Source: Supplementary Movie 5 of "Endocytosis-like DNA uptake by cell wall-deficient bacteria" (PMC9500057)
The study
The authors work with L-forms of the filamentous actinomycete Kitasatospora viridifaciens, bacterial cells that proliferate without a cell wall. They ask whether such cells can take up DNA and other material from their surroundings, by what route, and what becomes of any internal compartments.

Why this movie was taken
It is one of three timelapses made to follow internal vesicles in living cells. The strain is L-form line alpha carrying pRed*, which makes mCherry in the cytoplasm (red); the authors identify a vesicle as an area inside the cell lacking mCherry. Two-day-old L-forms were resuspended in fresh osmotically stabilising LPB medium, gently spun to the bottom of a glass-bottom well and kept at 30 °C. Left panel: brightfield. Right panel: mCherry emission. Automated microscope, 60x air objective; z-stacks (1 µm steps, 12 µm in total) were taken every 15 min for 20 h. The paper does not say how the stack was reduced to the single view shown. The clock reads h:min. Scale bar 2 µm.

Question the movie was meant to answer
Does an internal vesicle in an L-form cell change over time, and if so, how and when?

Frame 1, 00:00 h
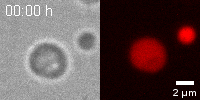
The large cell is an L-form, a bacterium living without its wall, so only the plasma membrane and the osmotic balance with the stabilising medium keep it from bursting. With no wall to impose a filament, it has rounded into a sphere about 3.7 µm across, beside a second L-form about half that width. L-forms in general proliferate without the usual division machinery: surplus membrane lets them bleb, tubulate or vesiculate (PMC3603455). The same pliable membrane could in principle fold inward and pinch off, trapping medium in a vesicle. mCherry made in the cytoplasm cannot readily cross a membrane, so such a compartment should exclude it; the movie asks whether one persists, grows, shrinks or opens.

At the start both cells retain mCherry, so their membranes are sealed. The large cell is dimmer, perhaps because its cytoplasm is more dilute or it expresses less mCherry. In brightfield its interior is paler than its rim, with a small bright spot off-centre. mCherry is already about a tenth lower in the same part of the cell, so a small vesicle may be present from the beginning, partly masked by fluorescent cytoplasm above and below. A shortfall this shallow does not settle it; the spot might equally be a refractile inclusion.

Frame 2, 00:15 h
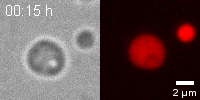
The large L-form probably holds a small vesicle. The off-centre spot has become rounder and more distinct in brightfield, about 0.8 µm across, and the mCherry dip is now easier to see at the same place in the cell. A refractile inclusion could also displace mCherry, but a membrane-bound pocket of medium, poor in protein, would account for both the pale appearance and the local loss of signal. This strengthens the vesicle reading that was left open at the start. The dip is shallow, as expected if fluorescent cytoplasm above and below a compartment this small adds to the signal.

Whether the vesicle itself grew is uncertain. Water entry or fusion with other vesicles could enlarge it within 15 min, but a slight change in focus or a turn of the cell would also make it clearer, and the large cell's mCherry is slightly brighter overall. Both cells keep their size, round outline and mCherry, so neither has lysed or visibly divided.

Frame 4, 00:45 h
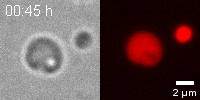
The large L-form's membrane has begun to fold inward at one place on its edge, close to the probable vesicle. A small notch breaks the dark rim by 00:30 and is still there at 00:45, and the mCherry outline is flattened at the same site, so the cell surface has probably changed shape rather than just its contrast. With no wall to resist, a little surplus membrane could buckle inward and enclose medium. The notch could equally be the neck of a lobe bulging outward beside it, an early step in proliferation, or a fold turned into view as the cell rolled.

The vesicle's bright spot keeps about the same width, but its mCherry shortfall deepens with each frame, to about a fifth below the rest of the cell, and the mCherry-poor zone now reaches toward the notch. The compartment may be swelling in depth or moving toward the membrane. No open channel to the notch can be resolved. mCherry rises meanwhile in the large cell, perhaps from continued synthesis, although the neighbour also brightens and a shared focus change could contribute. Its retention shows that the membrane remains sealed despite the deformation.

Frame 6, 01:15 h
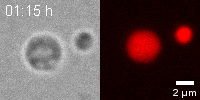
The large L-form abruptly loses its probable vesicle between 01:00 and 01:15, most likely by emptying it to the outside. Up to 01:00 the compartment was still becoming more evident, with mCherry there about a quarter below the rest of the cell. By 01:15 the bright spot, the notch and most of the dip are gone. In the same step the cell narrows by about 6% in mCherry and 3% in brightfield, faster than its slow narrowing before, and mCherry in the cytoplasm rises by about a tenth, yet the cell's total mCherry stays within 1%.

The cell has therefore apparently lost volume that held no mCherry while keeping its cytoplasm. That is expected if the vesicle fused with the plasma membrane, perhaps at the notch, and a paler gap in the rim near its former site would fit. Rupture inward should instead dilute mCherry without shrinking the cell. Rolling cannot be excluded, because the rest of the interior also rearranges, but rolling alone would not shrink a sphere. The neighbour does not change in step, which argues against a focus jump or an osmotic shock. No opening is seen directly, so release remains an inference.

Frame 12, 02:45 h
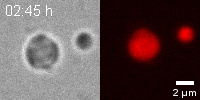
The large L-form reshapes its surface during these 90 minutes, and by the end mCherry is thinning beneath the reshaped part. The old dip does not return at its former site. From about 01:45 the dark patches of the interior hold their places around the rim, so the cell is no longer rolling noticeably, and the earlier vesicle is unlikely to be only briefly turned away. This favours its real loss.

From about 02:15 one side flattens and a blunt shoulder forms beside it, in both channels. Slight surplus of membrane over volume would permit this, and it could precede a lobe, but no bud or neck has formed. mCherry at the shoulder is a little low from 02:15 and about an eighth below the expected level by 02:45. A new compartment could be starting there, well away from the old site, although a narrow shoulder also contains less depth of cytoplasm.

Both cells look slightly smaller and dimmer in mCherry by 02:45. A shared cause, such as bleaching, focus drift or mild osmotic water loss, is likelier than leakage from one cell.

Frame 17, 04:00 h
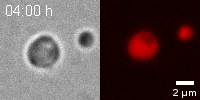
The large L-form now contains a second probable vesicle, better supported than the first because both channels agree over several frames. The mCherry shortfall beneath the shoulder deepens from under a fifth at 03:00 to about a third by 04:00, and a bright spot appears there in brightfield from 03:15 to 03:30. The mCherry-poor zone is wider than the spot, so the compartment probably lies near the membrane and displaces much of the cytoplasm there.

This is probably not the earlier vesicle rolling back into view: it lies about a quarter of the way round the cell from the old site, and the dark patches of the interior stay put while it emerges. The cell keeps narrowing, by about 5% in this interval, so surplus membrane may have folded inward and enclosed medium. In Listeria L-forms, excess membrane invaginates and can pinch off vesicles of outside fluid (PMC5123018), and osmotic deflation alone drives inward budding in lipid vesicles (PMC10859933). No inward neck is resolved here, and swelling of a compartment too small to see would look similar.

The shoulder rounds off by 04:00 without budding, which argues against an early lobe. Both cells dim together, consistent with bleaching, and neither lyses.

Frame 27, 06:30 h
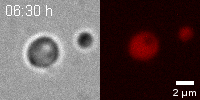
The large L-form keeps its probable vesicle for the whole 2.5 h, so this compartment is stable on a scale of hours. The mCherry dip and the brightfield bright spot stay matched just beneath the same part of the cell surface. The dip, a broad thinning toward the edge at 04:00, becomes a rounder patch about 1 µm across from 04:45, with a thin band of mCherry outside it. Cytoplasm between vesicle and plasma membrane would explain that band, favouring a closed compartment over an open pit, though fluorescence from above and below could mimic it. Sustained swelling is not evident. The vesicle's steady position suggests little rolling, and perhaps that crowded cytoplasm or membrane contact holds it.

mCherry fades in both cells, mostly gradually, but more in the small one. Bleaching probably dominates, yet my shared-cause explanation is incomplete: the large cell may be replacing more mCherry. Both stay intact, and neither divides.

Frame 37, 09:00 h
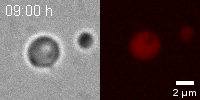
The large L-form holds its probable vesicle for another 2.5 h, at the same site beneath the membrane and at about the same size. The bright spot and the mCherry dip still coincide at 09:00. The dip loses contrast, but the surrounding cytoplasm dims too, so this need not mean that mCherry is entering. Such stability suggests a sealed compartment near osmotic balance with the cytoplasm, with no visible swelling, emptying or fusion with the plasma membrane.

The two cells now differ more clearly in physiology. mCherry falls gradually in both, but the small L-form becomes faint while the large one keeps much of its signal. The small cell stays dense and sharply bounded in brightfield, which argues against lysis or gross leakage. Bleaching with little new synthesis is likelier there, whereas the large cell is probably still making some mCherry, though its greater depth of cytoplasm also helps it stay visible. Neither cell measurably grows or divides.

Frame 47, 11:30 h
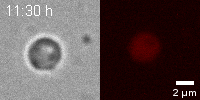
The small L-form lyses between 09:45 and 10:00. In the last hour it swells by about 5% in width and its dense centre becomes slightly paler; at 09:45 it is still sharply bounded. By 10:00 only a pale smudge remains and mCherry is essentially gone, and by 10:45 the remnant is a small dark speck. Without a wall, one membrane tear is enough to spill the cytoplasm, leaving probably collapsed membrane and debris. Swelling first would fit water entry that stretched the membrane until it tore, though a change of focus could widen the cell a little too. Its earlier fading, which I attributed mainly to bleaching with little synthesis, fits a cell already failing.

The large L-form survives in the same medium, so a general osmotic failure is unlikely. It also becomes nearly 5% wider by 11:30, mostly after its neighbour has burst; slight swelling, growth or focus drift could do this. A flattened facet on its edge, away from the vesicle, forms no bud. Its probable vesicle stays in place as a bright spot and still excludes mCherry, but the shortfall shrinks from about a third to a quarter of the surrounding level. mCherry may be entering slowly, or the vesicle may be moving out of focus.

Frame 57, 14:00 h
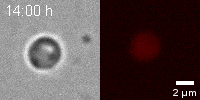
The surviving L-form is in a near-steady state: over these 2.5 h it neither grows, divides nor lyses. Its width stays level or falls very slightly, so the small widening I noted at 11:30 has not continued, which weakens growth or progressive swelling as its cause. The flattened facet softens toward a rounder outline without forming a bud or neck, so it was probably a passive membrane deformation rather than an early step in proliferation.

The probable vesicle persists as a bright spot at the same place beneath the membrane. Its shape varies a little between frames, with no sustained enlargement, splitting or emptying. In single frames the mCherry dip is close to noise, but taken over several frames the cytoplasm signal is still about a sixth lower at the vesicle, at the same site. The compartment therefore still excludes some mCherry, though less clearly than before. Partial mixing, a shift in depth or a background that does not bleach could each weaken the contrast. mCherry fades slightly but remains inside a sharply bounded cell, which fits bleaching with little net synthesis better than a leaking membrane. The neighbour's remnant is unchanged, with no sign of uptake by the survivor.

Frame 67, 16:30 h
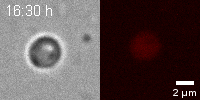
The surviving L-form stays in the same steady state for another 2.5 h, with no growth, budding, division or lysis. The last trace of the flattened facet rounds out by 16:30, so the membrane is still fluid enough to relax, and nothing suggests proliferation.

The probable vesicle keeps its place and approximate size beneath the membrane, its shape varying only as much as between neighbouring frames. The darker cytoplasmic patches, beside it and at the far edge, also hold their positions, so the cell is not rolling; it may be stuck to the glass, with a crowded interior that hardly mixes on this scale. Over the interval mCherry remains about a fifth lower at the vesicle than elsewhere, so exclusion has not collapsed even though single frames are too noisy to show it. Long persistence without swelling fits a sealed compartment in osmotic balance. A stable inclusion that displaces cytoplasm would look similar.

mCherry fades a little further, and the sharp cell outline still favours bleaching with little new synthesis over leakage.

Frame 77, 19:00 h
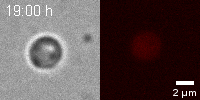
The surviving L-form changes little over these 2.5 h: it stays round, keeps its width to within about 3% and neither buds nor lyses. The probable vesicle remains beneath the same stretch of membrane. Its bright spot looks slightly more drawn out in some frames, but no more than it varies between neighbours, so swelling, splitting or emptying is not supported. The dark cytoplasmic patches also stay put.

The rapid changes to the internal compartments all came in the first few hours; afterwards the later vesicle has kept its place while its mCherry contrast weakened. Taken over the interval, mCherry is still lower at the vesicle than in the cytoplasm around it, so the compartment remains at least partly closed to the protein. That fits a sealed vesicle with little net water flow or membrane traffic, but the stillness could also mean that the cell is nearly dormant. Its intact outline and retained mCherry show a closed membrane, not active metabolism, so the "steady state" I described need not be an actively maintained one. mCherry dims by roughly a tenth, consistent with bleaching without much replacement.

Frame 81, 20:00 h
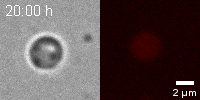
The surviving L-form ends the 20 h intact, and its probable vesicle neither opens, splits nor swells in this last hour. The bright spot and neighbouring dark cytoplasmic patches keep their places beneath the membrane. mCherry is faint but confined to the cell, and over the last two hours it is still about a sixth lower at the vesicle, so some exclusion survives to the end.

A pale, blurred body about 1 µm wide appears beside the cell only at 19:45. It is probably debris or a small L-form drifting past out of focus, like the pale bodies that passed near the cell at 15:30 and 16:00. Expulsion of the vesicle is unlikely, because the internal spot is unchanged and the cell surface shows no notch, neck or shrinkage. The body has no detectable mCherry, but so small a bud would be hard to detect this late.

Overall, the movie supports one internal compartment that was lost abruptly at 01:15, most likely to the outside, and a second that emerged elsewhere in the cell by about 03:30 and then persisted. It does not show how either formed, and neither uptake nor release of contents is seen directly.

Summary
A Kitasatospora L-form has only its plasma membrane to contain it, so small mismatches between membrane area and cell volume can deform the surface or, in principle, trap medium inside. The large cell starts with a small internal spot where mCherry is about a tenth low. The shortfall deepens to about a quarter by 01:00, and a surface notch appears nearby at 00:30. By 01:15 spot, notch and most of the dip are gone and the cell is smaller. The surface flattens elsewhere from about 02:15, mCherry thins there by 02:45, and a second probable vesicle is clear by 03:30. It becomes a rounder patch about 1 µm across and keeps its place to 20:00.

The second vesicle's mCherry shortfall is close to 40% until about 08:00 and falls to about a sixth to a quarter after 12:00, so exclusion weakens but is never lost. The small neighbour swells slightly and lyses between 09:45 and 10:00. The large cell stays intact and never visibly divides, so its membrane survives the whole period, though whether its metabolism stays active is unknown.

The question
Yes, with limits. A probable vesicle becomes more evident over the first hour, then disappears between 01:00 and 01:15. The cell narrows and its cytoplasm becomes brighter while its total mCherry is unchanged. This is what emptying to the outside predicts; opening inward would dilute mCherry. The inference is strong but not proven, because no opening is seen and the interior rearranges in the same step. In a sister movie an internal spot also vanishes within one 15 min frame while the cell survives. The second vesicle lies elsewhere in a cell that is no longer rolling, so it is probably a different compartment. It then neither swells nor opens visibly. How either vesicle formed, and the fate of the contents, remain unproven.

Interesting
The large L-form narrows from about 3.7 to 3.1 µm by 06:30, while its surface dents and flattens, and the small one narrows as well. Shared water loss could create the surplus membrane that folds inward. I am unsure, because focus may alter apparent width. Measuring volume and membrane area in full stacks with a membrane dye, under controlled osmolarity shifts, would test it.

The small L-form starts brighter than its neighbour but loses mCherry faster for hours, then swells by about 5% in width in the hour before lysis. The relative loss is secure; its cause is not. Weak synthesis or slow leakage could mark a failing cell. Varying light dose, blocking protein synthesis and adding an impermeant DNA dye would separate these from bleaching.

The later vesicle hardly moves for over 15 h, as do nearby dark cytoplasmic patches, while its mCherry contrast falls between about 08:00 and 12:00. Slow entry of mCherry, a shift in depth or an unbleached background could explain the fall, and membrane attachment, crowded cytoplasm or dormancy the stillness. A membrane dye with full stacks, inert cytoplasmic particles and an energy-state reporter could distinguish them.

